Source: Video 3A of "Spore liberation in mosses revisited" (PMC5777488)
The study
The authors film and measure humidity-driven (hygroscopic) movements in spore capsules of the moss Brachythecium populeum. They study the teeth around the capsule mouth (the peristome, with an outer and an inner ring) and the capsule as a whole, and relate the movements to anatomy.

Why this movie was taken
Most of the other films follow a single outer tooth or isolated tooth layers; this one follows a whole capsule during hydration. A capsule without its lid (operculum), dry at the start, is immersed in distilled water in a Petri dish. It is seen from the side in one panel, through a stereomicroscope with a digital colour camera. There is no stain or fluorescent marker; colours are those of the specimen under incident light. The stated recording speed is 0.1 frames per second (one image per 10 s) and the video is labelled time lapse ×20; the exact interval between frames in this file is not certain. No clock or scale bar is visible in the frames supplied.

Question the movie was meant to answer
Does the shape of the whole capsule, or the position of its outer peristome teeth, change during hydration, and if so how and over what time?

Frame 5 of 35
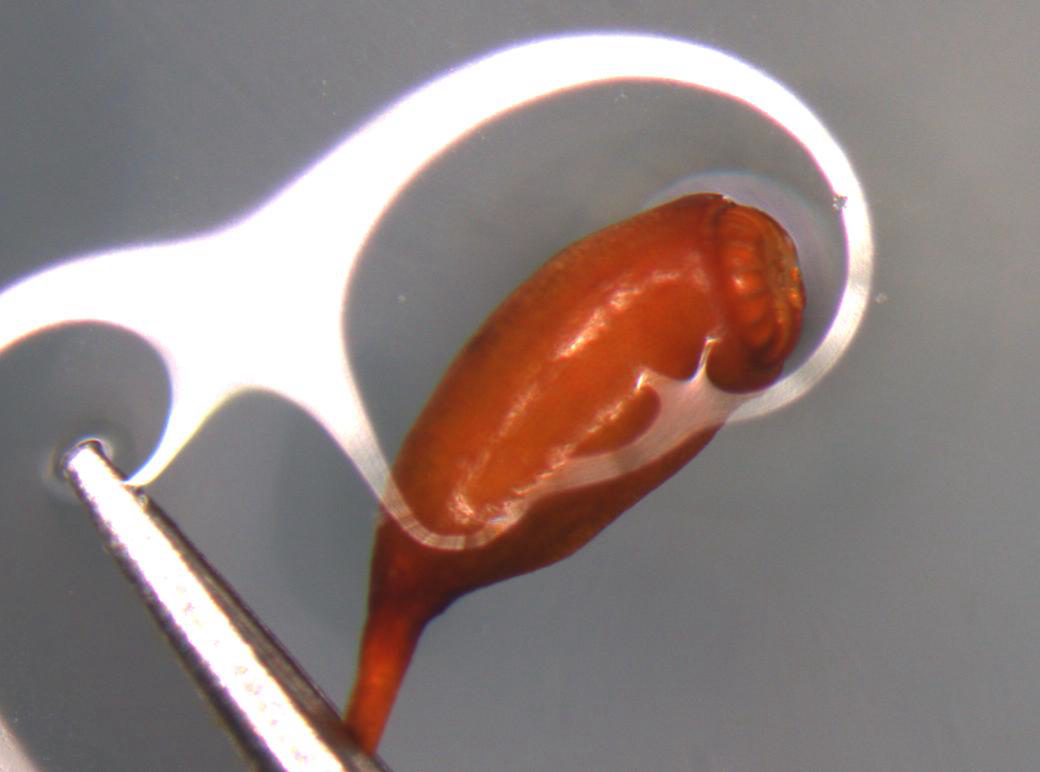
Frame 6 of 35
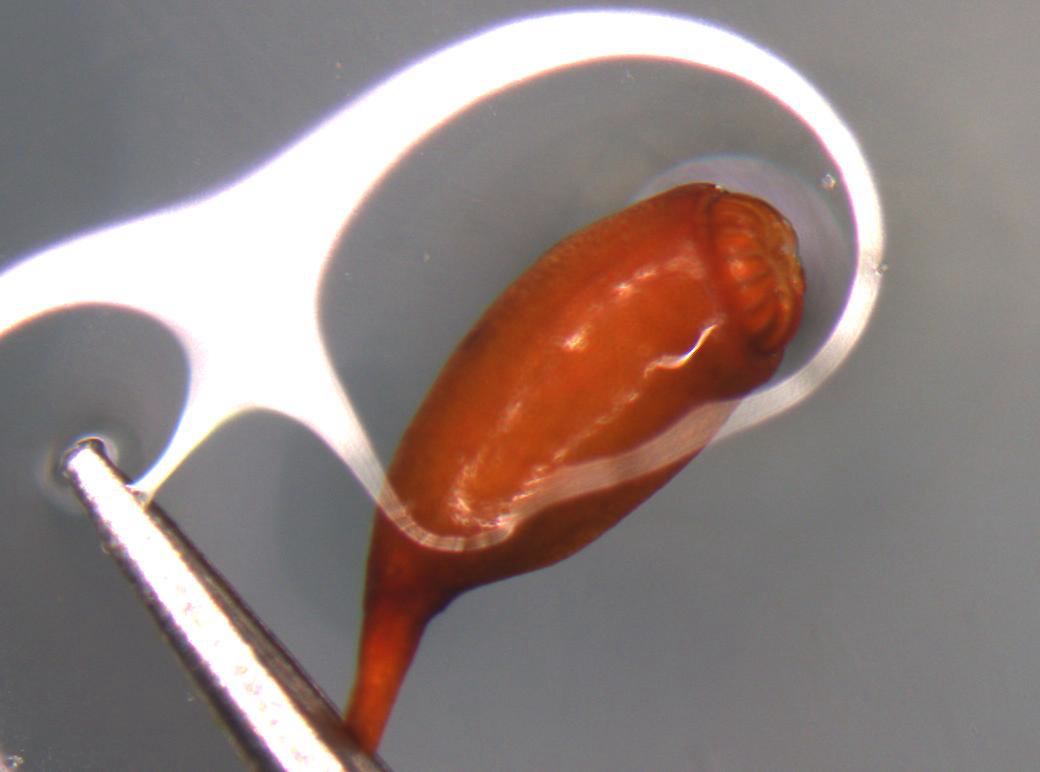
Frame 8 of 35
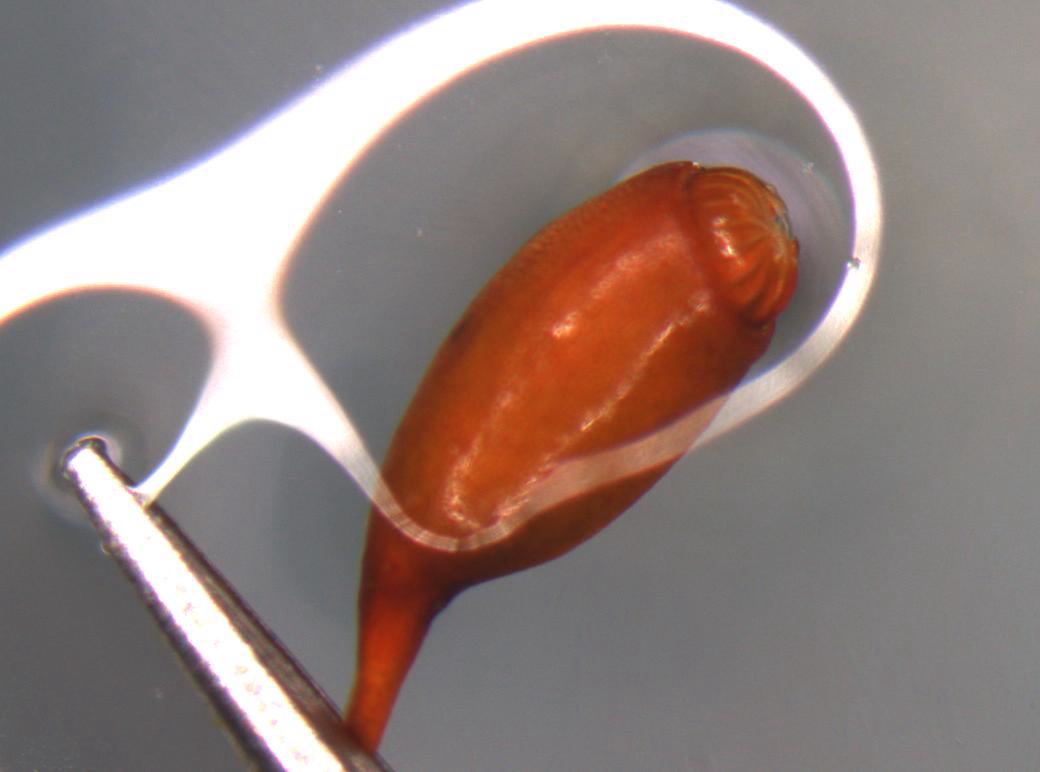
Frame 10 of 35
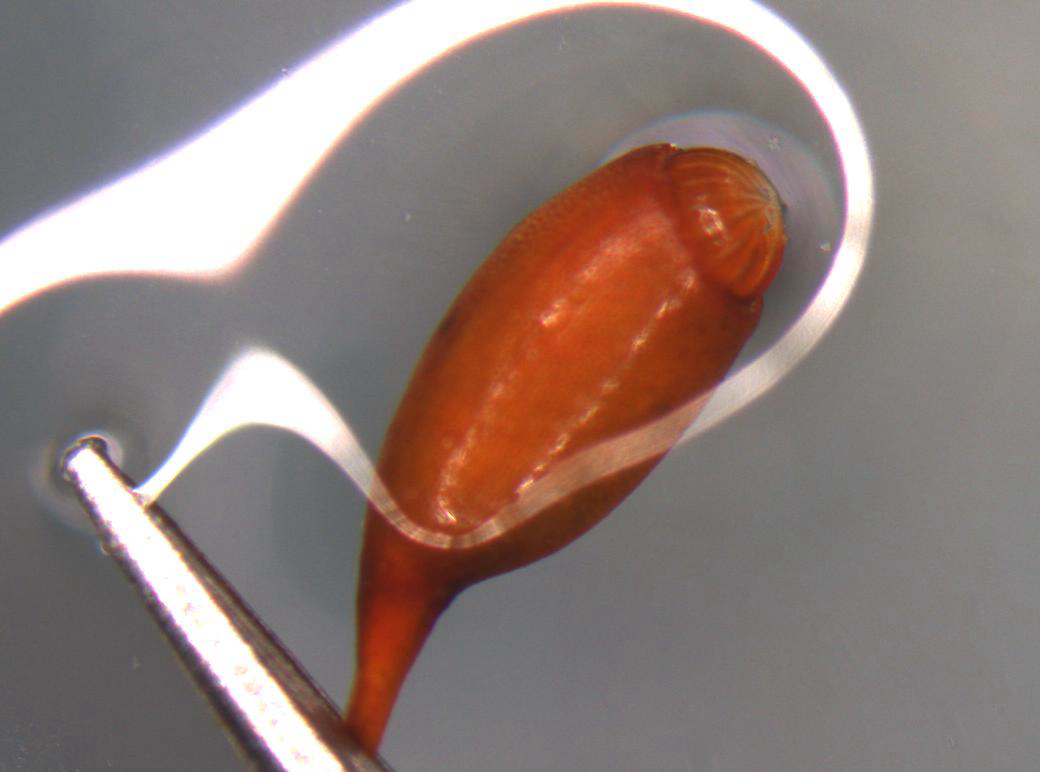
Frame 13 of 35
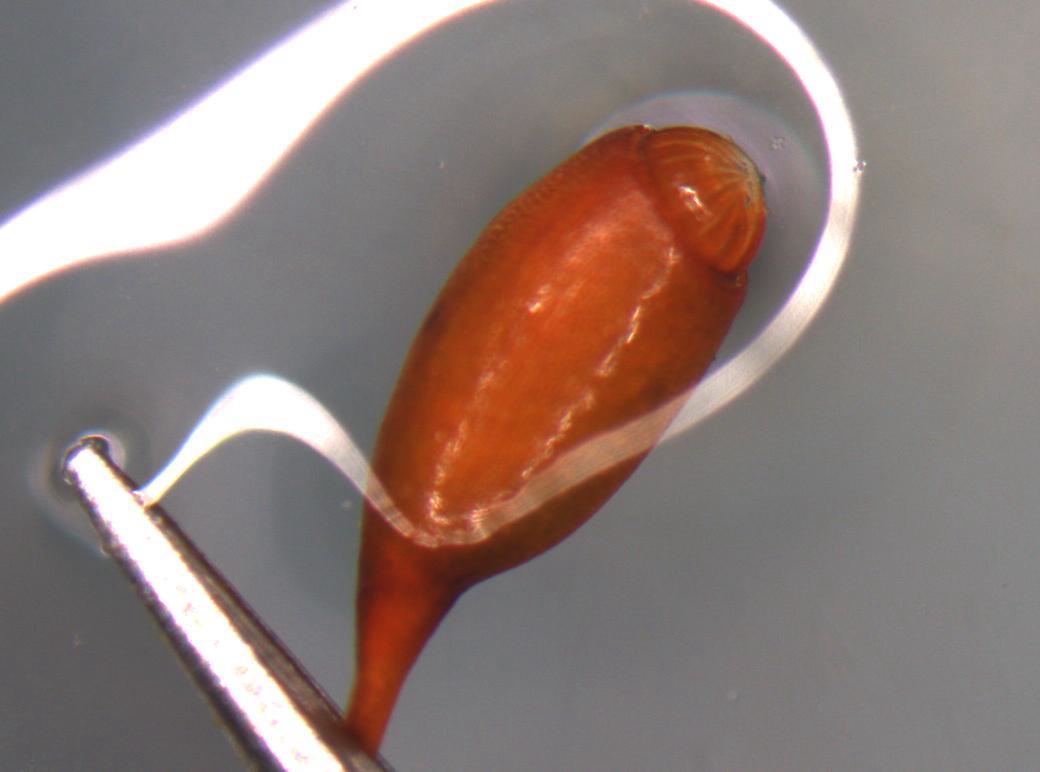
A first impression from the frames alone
Hydration swings the whole capsule upright, on a slower clock than tooth closure or urn filling. Seen: from about frame 5 the mouth end turns steadily upright, by very roughly 15-18 degrees in all (my notes). Displacement is largest at the mouth and nearly zero at the grip. The turn runs at about 1.5 degrees per frame early, slows to about 1 degree over frames 22-27, and stops by frames 32-35. Most of it happens after the urn's girth has levelled off. Known: peristome movement is the usual focus of hygroscopic control of moss spore release. Inference: the capsule's attitude is a second humidity-controlled variable. A wet mouth would be raised and closed, and a dry mouth inclined and open, which could change how spores shake out. The decaying rate suggests water slowly entering thicker tissue rather than a sudden mechanical release. A slow surface-tension pull remains possible.

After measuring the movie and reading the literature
Wetted moss capsule swings slowly at its neck
In the one wetting film available, a dry moss capsule fattens within about a minute and then, more slowly, swings about 20 degrees into line with its stalk; the paper mentions this straightening but does not measure it or report that it comes later than the swelling.

The decisive tests for cause, a fully submerged capsule and a humid-air cycle, do not exist in these films, and there is only one wetting and one drying event. What follows is a firm movement with an unproven cause.

A dry Brachythecium populeum capsule leans away from the line of its stalk. Once wetted it plumps up quickly, then swings back towards that line. With the forceps fixed to within 0.2 px, the urn axis turns 19.6 degrees between frames 5 and 35, against a late scatter of 0.02 degrees. It is fastest near frame 10 (1.8 degrees per frame), has slowed to 0.2 by frames 22-27 (the first reader's 'about 1' is wrong), and has stopped by frame 32.

The swing has its own clock in this capsule. Girth is 94% complete at frame 8, yet three quarters of the turn is still to come; time constants are about 2.6 and 8.6 frames. The hinge is at the neck: the seta just above the grip keeps its direction while everything beyond turns.

The drying film, Video 3B, helps. The capsule first loses girth with no turn, then leans back about 10 degrees as the neck thins. I infer that slow wetting of neck tissue drives the turn, at about 60%. Several results weaken this. Neck width matches the swing's timing at 100 px, but is faster at 60 px and slower at 140-180 px. Half the drying lean happens while the surface film is still retracting. The drying turn is half as large, its exact hinge depends on the tracing method, and one-sided swelling was not shown, though neck tissue looks unequal in Fig 1B.

Capillary pull therefore stays a real rival, about 25%. The meniscus moves with the capsule over most of the swing (r=0.95), though the opposite way at start and end. Out-of-plane tilt may contribute, because apparent length rises 16% with the angle.

The paper already says that hydration is 'accompanied by erection of the capsule' and that capsule changes are slower than tooth movements. Fig 6 shows it, Fig 8 plots only diameter, and no angle, lag or hinge is given. Searches found no closer paper. The headline is thus known from the source; left over are a lag and a neck hinge, each measured in one capsule. Whether the lean alters spore shedding is untested, and 'upright' is only image direction.

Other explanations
1. Capillary pull by the meniscus, alone or on a softening stalk: about 25%. For: a bright meniscus ring hugs the capsule throughout; its right edge moves with it (x 857 to 803 over f7-f23; r=0.95 with angle over f5-35); in 3B half the lean coincides with retreat of the surface film. Against: a ring attached to the capsule would co-move anyway; at f5-7 ring and capsule move in opposite senses and at f23-35 the ring retreats 7 px while the angle drifts 1.2 deg; in 3B the other half of the lean continues as the film vanishes, with no bath. Needs a fully submerged capsule.
2. By-product of urn inflation or straightening: about 5%. For: both follow wetting (angle-girth r=0.86 in 3A, 0.94 in 3B). Against: girth is 94% done with 76% of the swing left in 3A; girth falls 13% with no turn in 3B.
3. Out-of-plane roll or tilt projected as a turn: about 8% as main cause. For: length rises 16% with angle, r=0.99. Against: the seta keeps its direction while the seta-urn angle changes.
4. Drift or slip in the forceps: <2% for 3A (shift <=0.2 px, seta tangent constant). In 3B the thinning seta may shift slightly in the grip.

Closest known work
Nearest, PMC5777488 (opened; source): same capsule, same swing, called 'erection'. Left as new: the angle curve, its lag behind girth, and the neck hinge (1 wetting, 1 drying event).
PMC6303758 (opened, keyword search only): humidity thresholds of peristome movement in pleurocarpous mosses including Brachythecium; no match for seta, inclin, capsule orientation or erect.
PMC10656297 (opened, keyword search only): Regmatodon peristome movement and spore release; no relevant passage on seta or orientation.
PMC11282784, PMC4239030 (openings only): peristome and spore studies.
PMC4735855 (opening only): post-floral stalk erection and seed dispersal in flowering plants, an analogue.
Lead from memory, untested: floras often describe capsules as more curved or inclined when dry, and hygroscopic setae (Funaria) are classic; these older sources could not be checked.

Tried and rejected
First segmentation returned nothing; rewritten. Polar-angle midlines were sensitive to the forceps edge and arc geometry and showed little neck bending in 3B (about 1 deg net, 480 px vs 90 px); perpendicular tracing put the 3B lean just above the grip, at 60-130 px, so the exact 3B hinge is method-dependent. The f2 trace is corrupted by glare and ignored. Rejected: forceps drift, urn inflation alone. One-sided neck swelling was not established: both edges spread. Nine searches found nothing closer than the source paper. No submerged or humid-air control, or repeat wetting, could be run.

